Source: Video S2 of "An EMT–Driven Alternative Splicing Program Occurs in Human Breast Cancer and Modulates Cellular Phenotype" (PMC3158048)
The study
The authors examine gene expression and alternative splicing in epithelial-mesenchymal transition (EMT), using immortalized human mammary epithelial cells (HMLE), and test how splicing factors affect cell shape and movement.

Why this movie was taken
It is one of three matched movies of migration inside a confluent monolayer, each of a different HMLE line. By file order and caption this one shows HMLE/pBP-Twist cells, which ectopically express Twist, a transcription factor used to induce EMT; no label in the frames names the line. Cells labelled with the whole-cell dye CMFDA (green) were mixed 1:20 with unlabelled cells of the same type, so the dark areas also contain cells that cannot be seen. Grey balls mark centroids of tracked cells; coloured lines are single-cell tracks from semi-automated tracking in Imaris. The meaning of the track colours and colour bar is not stated. Single panel with a grid; grid spacing is not given. The printed clock runs from 0 to 12 h; stated imaging interval 10 min, though the file has more frames than that implies.

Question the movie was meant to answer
How do individual labelled cells move within a confluent monolayer over 12 h, and how far?

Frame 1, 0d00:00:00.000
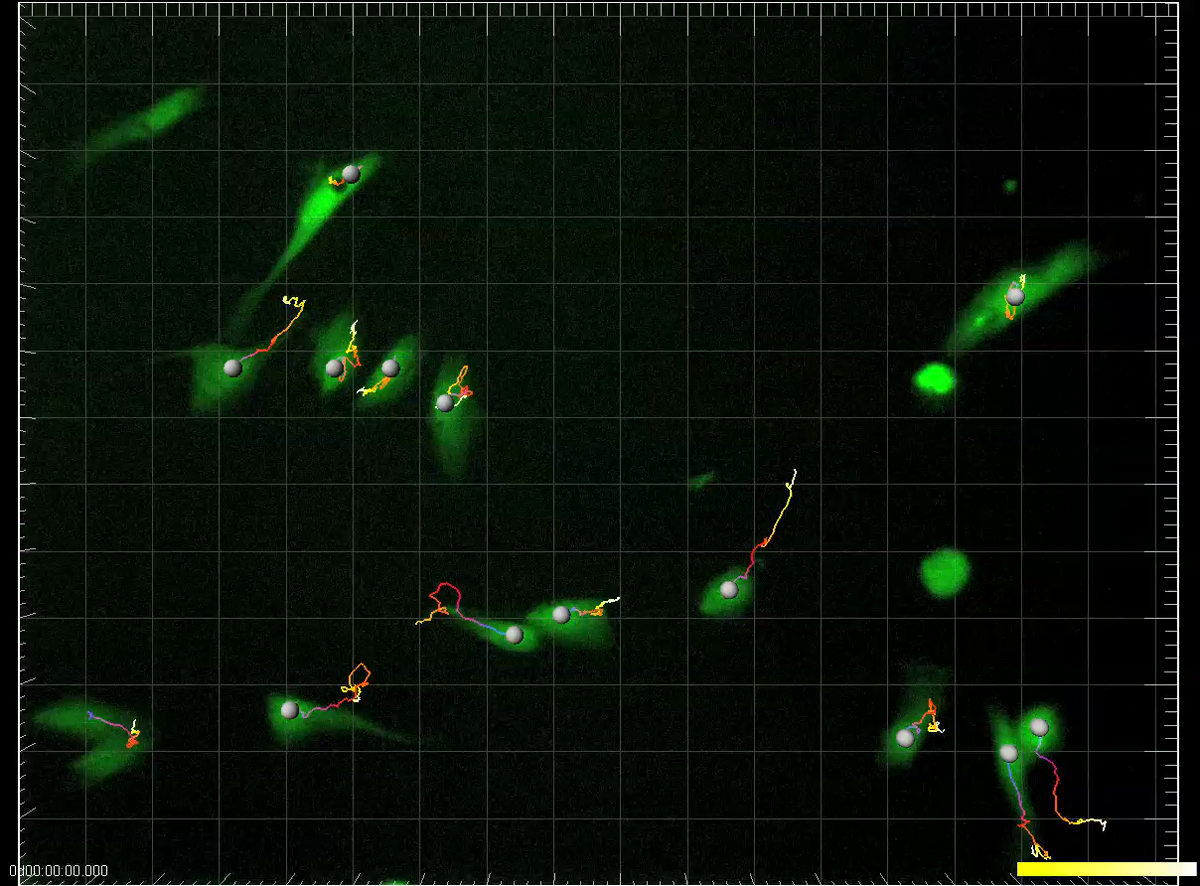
These human mammary epithelial cells express Twist, a transcription factor that in HMLE cells lowers E-cadherin (PMC11763985), which should loosen cell-cell junctions and favour a mesenchymal, front-rear organization. HMLE cells without Twist keep high E-cadherin and should form a cohesive sheet. Cohesion need not mean immobility: in other confluent epithelia, displacements are correlated over ten or more cells (PMC7075903). The experiment asks how far a cell travels after EMT when it is still packed among neighbours and has to slip past them. CMFDA fills the cytoplasm of about one cell in twenty, so each labelled cell reveals its whole outline while its unlabelled neighbours occupy the dark space.

At time zero many labelled cells are already mesenchymal in form: several are spindle-shaped, and some draw out a long, thin process from a broader body, which suggests polarity. They point in different directions, so the population shows no common axis. Others are short and compact, so shape is mixed. The V-shaped body at the far left has two separate bright centres and is probably two overlapping cells. Two untracked cells are round with no processes; they could be in mitosis, poorly attached or dying, and one frame cannot decide. Complete tracks are already drawn, so they preview later movement: some cells will apparently make fairly direct excursions, while others double back and stay local. No movement has been seen yet.

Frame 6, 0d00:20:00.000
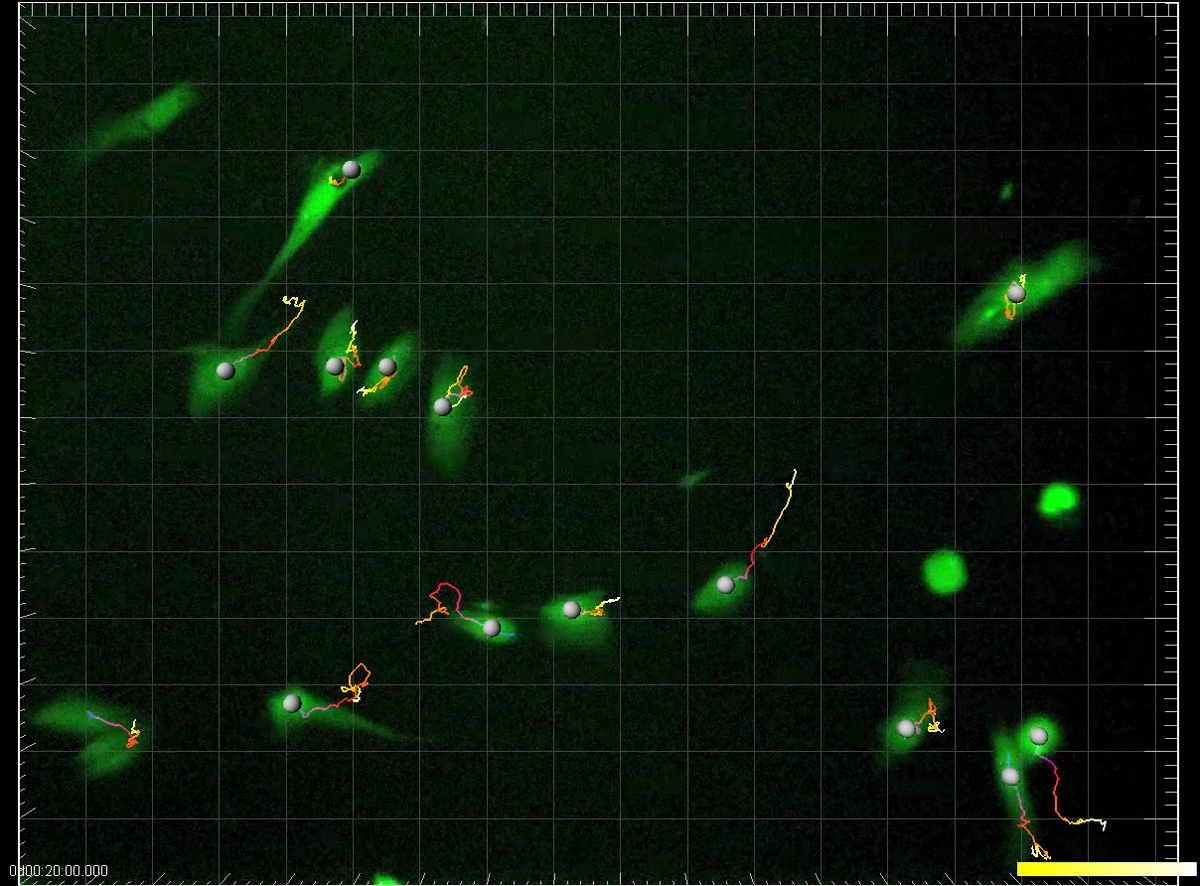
The attached Twist cells have begun to move, but slowly and each in its own direction, as expected for single cells working their way past neighbours rather than a sheet flowing together. Two touching cells near the middle part. One advances about a third of a grid square along the line of its long process and shortens, probably pulling in its rear, while its partner shifts slightly the other way. That contact was therefore easily released, which fits weak adhesion but does not measure E-cadherin. A slender cell in the lower right slides along its long axis, while the cell beside it becomes more compact and round. Most other spindle cells keep their shape and barely shift.

One bright, round, lobed cell travels over two grid squares, mostly in the first 10 minutes. That is far too fast for crawling here, so it is probably detached and drifting, perhaps dying. The other round cell stays put, and its state remains open.

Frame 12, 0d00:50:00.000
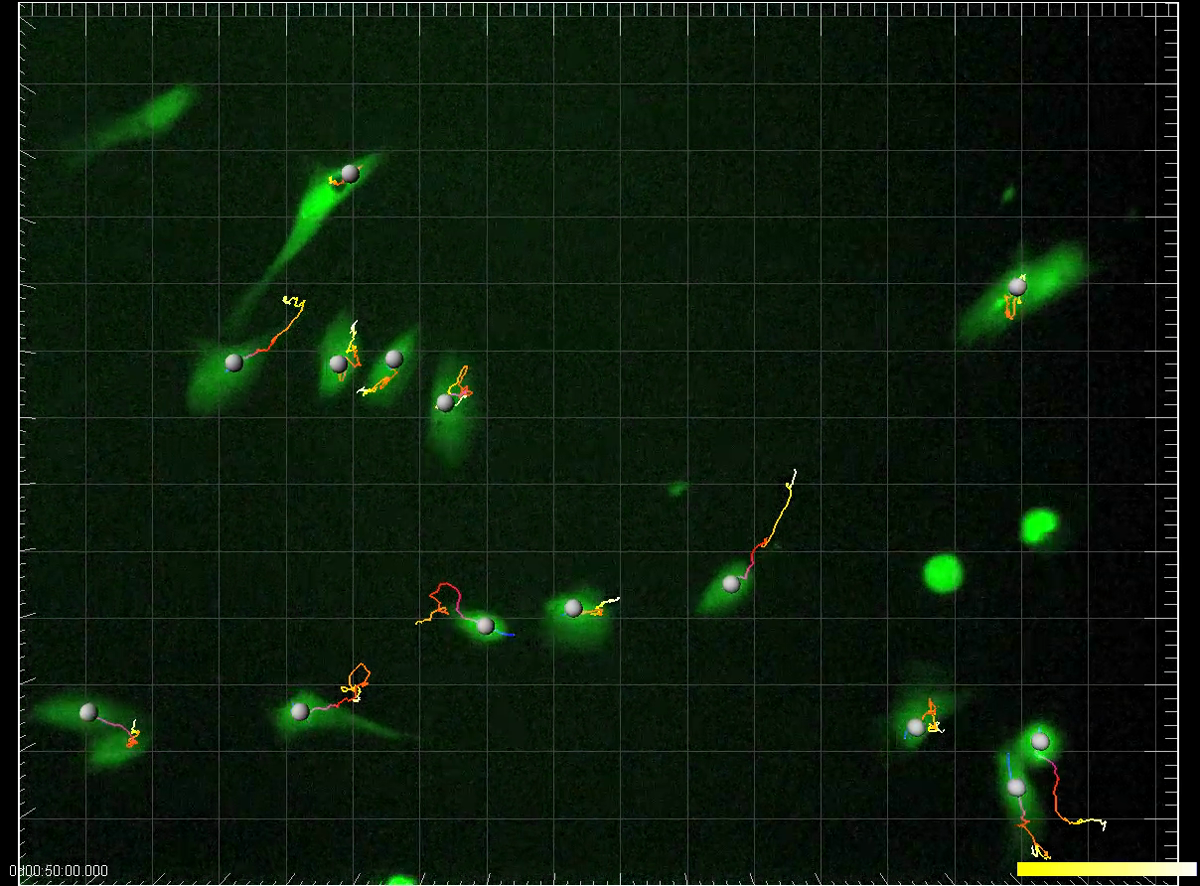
The Twist cells keep moving slowly and independently, each shifting about a fifth of a grid square or less in half an hour. The round untracked cell stays in place, so the whole field is not drifting.

In the lower left, the cell with a long process moves its body toward that process as the process shortens. So here the process is not simply a trailing tail. It may be a leading extension that holds while the body is drawn up, although simple retraction would look similar. In the lower right, the slender cell slides lengthwise past its compact neighbour while still touching it, so this contact does not lock the pair together. Nearby, a broader cell shifts slightly and extends a faint projection, perhaps a new protrusion. The middle pair stays apart, and its gap widens slightly.

The lobed cell slows to about half a grid square and changes orientation, supporting loose attachment. Its round neighbour is not static: since the start it has shrunk from about 0.66 to 0.55 grid square across while brightening. That fits a cell rounding up, as at mitotic entry or on detachment, though a change of focus could contribute; no furrow is visible.

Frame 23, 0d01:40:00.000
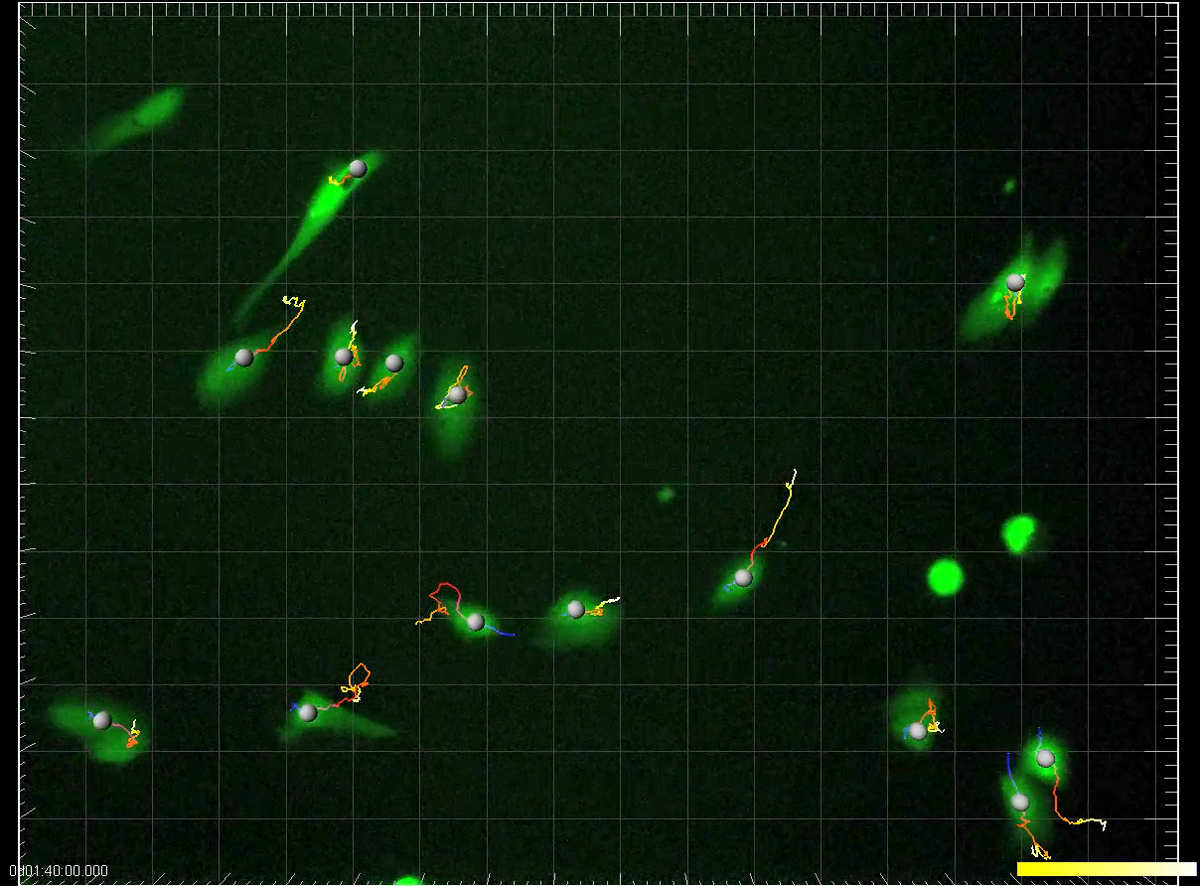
The Twist cells are still creeping one by one, most by less than a quarter of a grid square in 50 minutes, so loosened adhesion has not made movement fast in this packed layer. Several neighbours shift in roughly the same direction, but others reverse or hardly move, which argues against whole-sheet flow.

The large cell at the upper right changes shape more than position: one end shortens and splits into two blunt arms. It may be extending competing protrusions, although an overlapping labelled cell could look the same. The broad lower-right cell loses its faint projection and becomes compact, so that protrusion, if it was one, did not hold. The slender cell and its compact neighbour now move the same way by similar amounts, so weak contact need not mean separation. The lower-left cell's long process keeps shortening while its body edges after it.

The lobed cell drifts less than before, and the round one shows no division.

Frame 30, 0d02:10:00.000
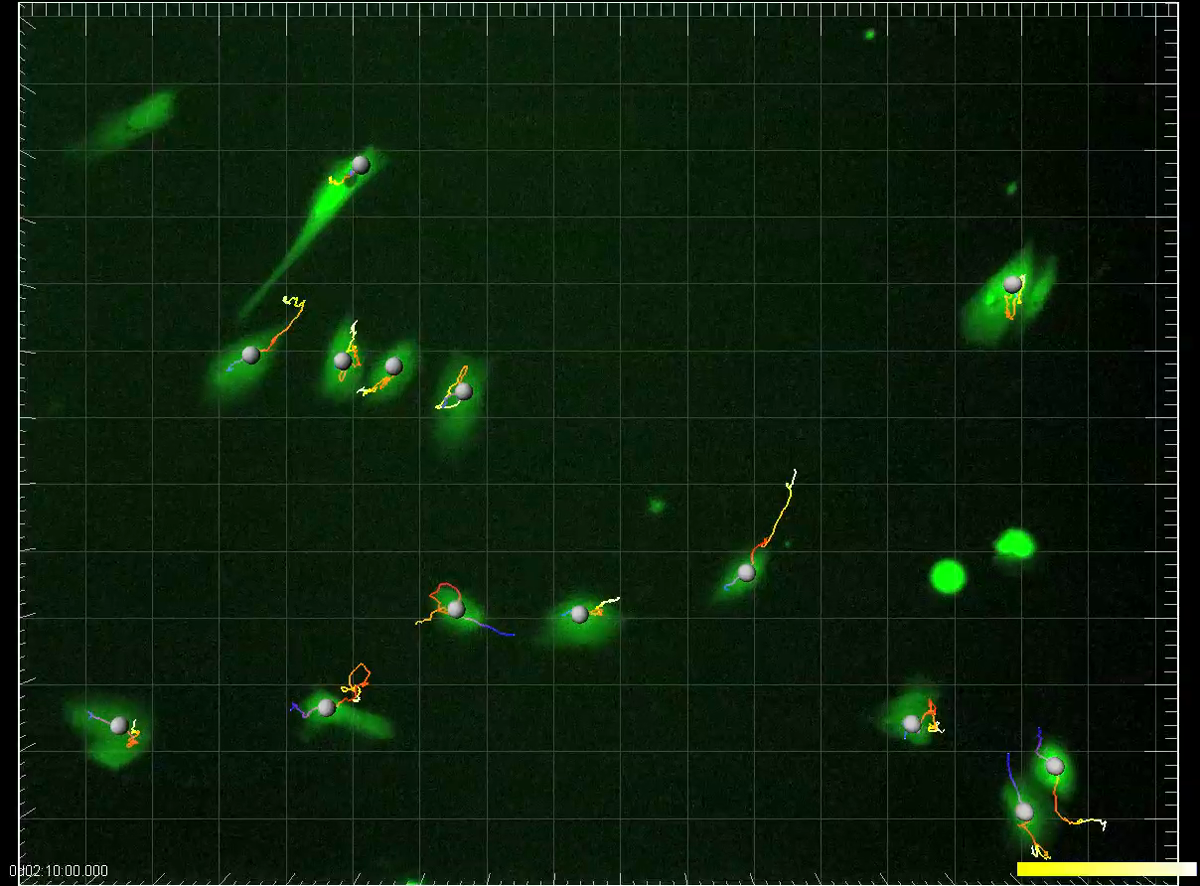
The Twist cells still creep singly, and the largest steps now come from cells drawing up their rear. In the lower-left cell, the tip of the long process stays almost fixed while the body moves about a third of a grid square toward it and the opposite end pulls in. That favours an anchored leading extension over simple retraction, probably with actomyosin contraction hauling the body forward. At the far left, the V-shaped body keeps two separate bright centres: the upper one withdraws its narrow outer end and slides over the lower, as expected if two weakly held labelled cells overlap.

The middle cell moves about a third of a square farther from its former partner, which hardly shifts, so their separation persists. The lower-right pair still travels together. Nearby, the broad cell spreads sideways with little net displacement.

The upper-right cleft persists, leaving two overlapping cells a real alternative to competing protrusions. The lobed cell turns again, as a loosely attached body would. Its neighbour has stayed round for over two hours, making normal mitosis less likely, though arrest or poor attachment remains possible.

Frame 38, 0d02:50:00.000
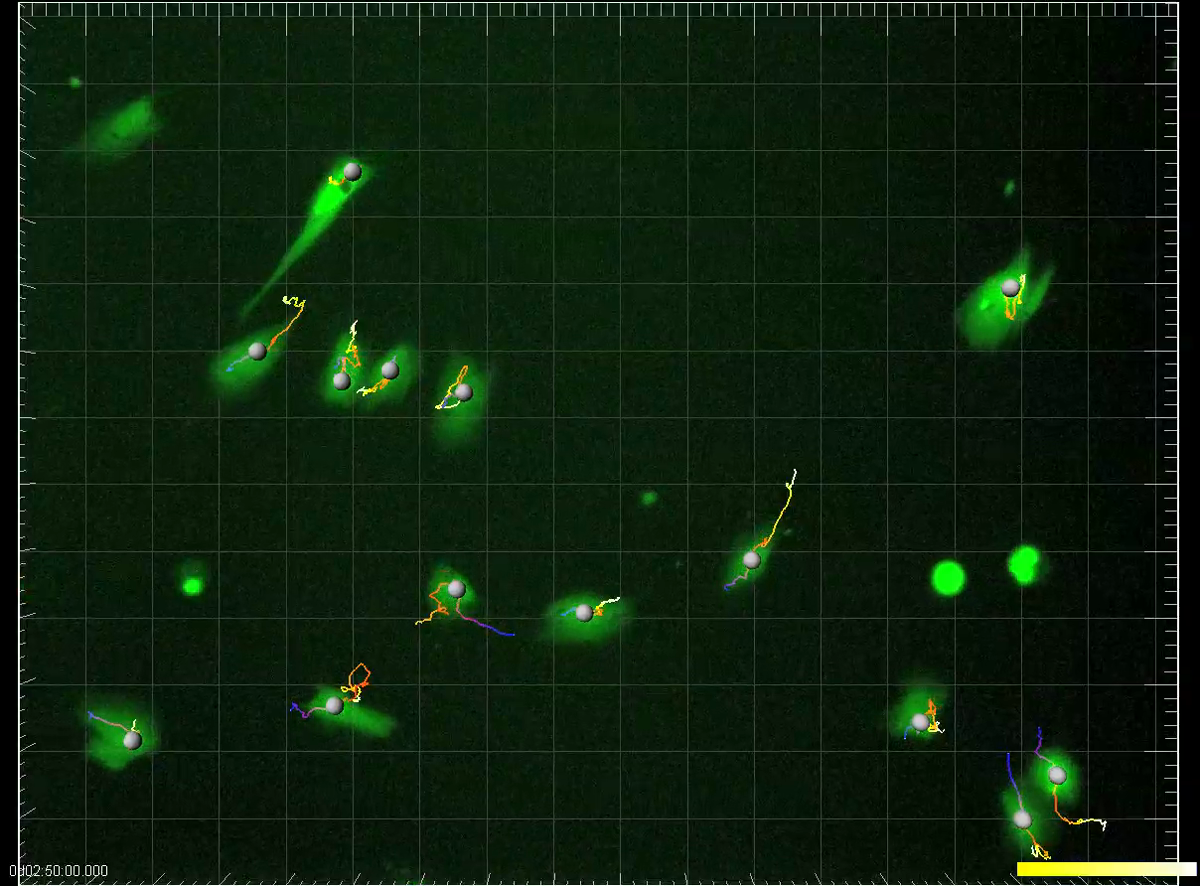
The Twist cells still creep singly, but direction is not firmly held. The middle cell that left its partner stops moving away lengthwise, rounds into a compact form and turns sideways, shifting about a third of a grid square. It may have lost its front-rear axis, or unlabelled neighbours may be blocking its path; neither can be seen here.

Other cells keep theirs. The untracked cell near the upper-left edge gives the clearest case: its rear and bright body both advance about 0.3 square toward its thin process, whose tip barely moves. The long spindle in the upper left draws its blunt end toward its process while the process tip stays put, the same pattern as in the lower-left cell, which continues more slowly. The lower-right pair still travels together. At the far left, the two labelled bodies now overlap so fully that their signals merge, and the single track there cannot be assigned to one cell.

A small untracked body enters and crosses more than two squares in about 20 minutes, so it is probably a floating fragment or dying cell. The lobed cell turns again; its neighbour remains round.

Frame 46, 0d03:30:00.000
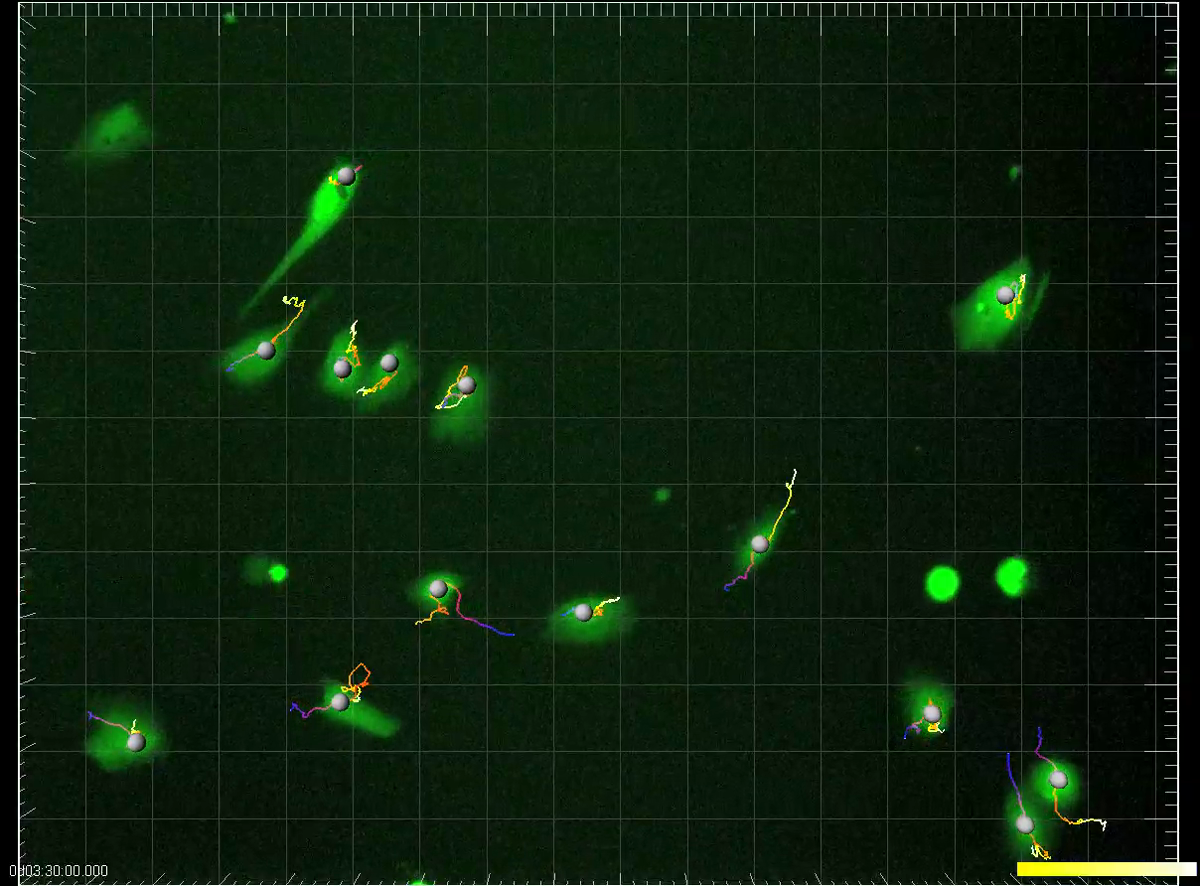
The Twist cells still creep singly, and the fastest cover only about a quarter to a third of a grid square in 40 minutes. The middle cell resumes moving away from its former partner, which barely shifts, so its earlier stall was a pause; it spreads sideways as it goes, as if re-forming a front-rear axis. The spindle to the right of that partner slides about a quarter of a square along its long axis. Below the upper-left spindle's tip, a cell pulls in its outer end and sends a faint thin extension the opposite way, probably a leading protrusion.

Three neighbours below that spindle shift the same way by small amounts, which could be local coupling or shared crowding; the lower-right pair edges oppositely, so the field is not drifting. The upper-right cell's narrow arm is now a thin separate strip, favouring a second labelled cell, though a withdrawing arm remains possible.

The small body reverses after a quick run, as floating material would. The round cell still shows no furrow.

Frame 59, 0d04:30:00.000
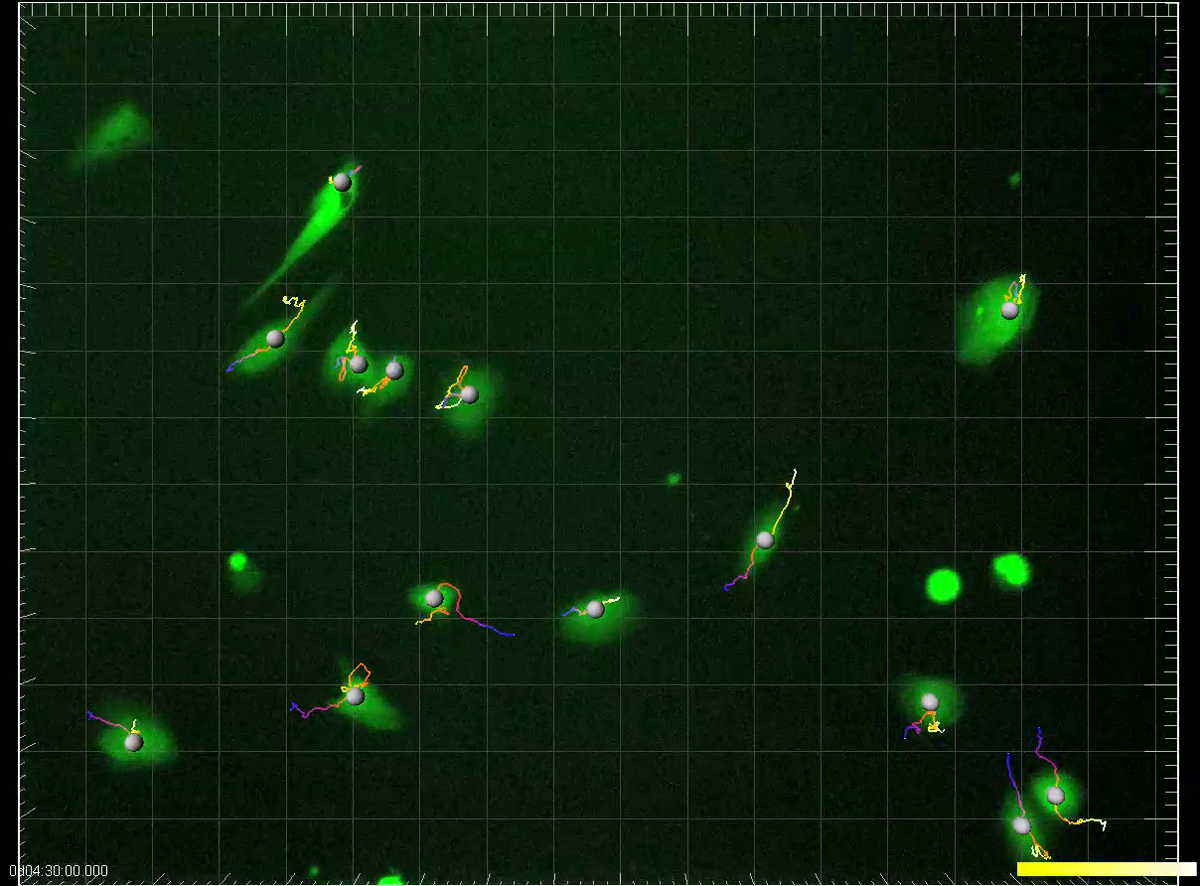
The Twist cells are still creeping singly, at best about a quarter of a grid square in this hour, while several rebuild their axis of polarity. The cell below the upper-left spindle supports the earlier reading of a leading protrusion: its thin extension lengthens and its body follows, narrowing into a spindle parallel to that neighbour. The lower-left cell keeps moving toward its nearly fixed process tip, then sends a faint new extension from its opposite side. It may be starting a second front that competes with the first.

In the lower right, the compact cell now slides along its slender partner, which barely shifts, so that pair no longer travels together. The middle cell rounds up again, so its sideways spreading did not establish a lasting axis.

The upper-right strip is no longer distinct and the cell is a smooth oval. This revives a withdrawing arm as the explanation, though renewed overlap could hide a second cell. The round cell still has not divided.

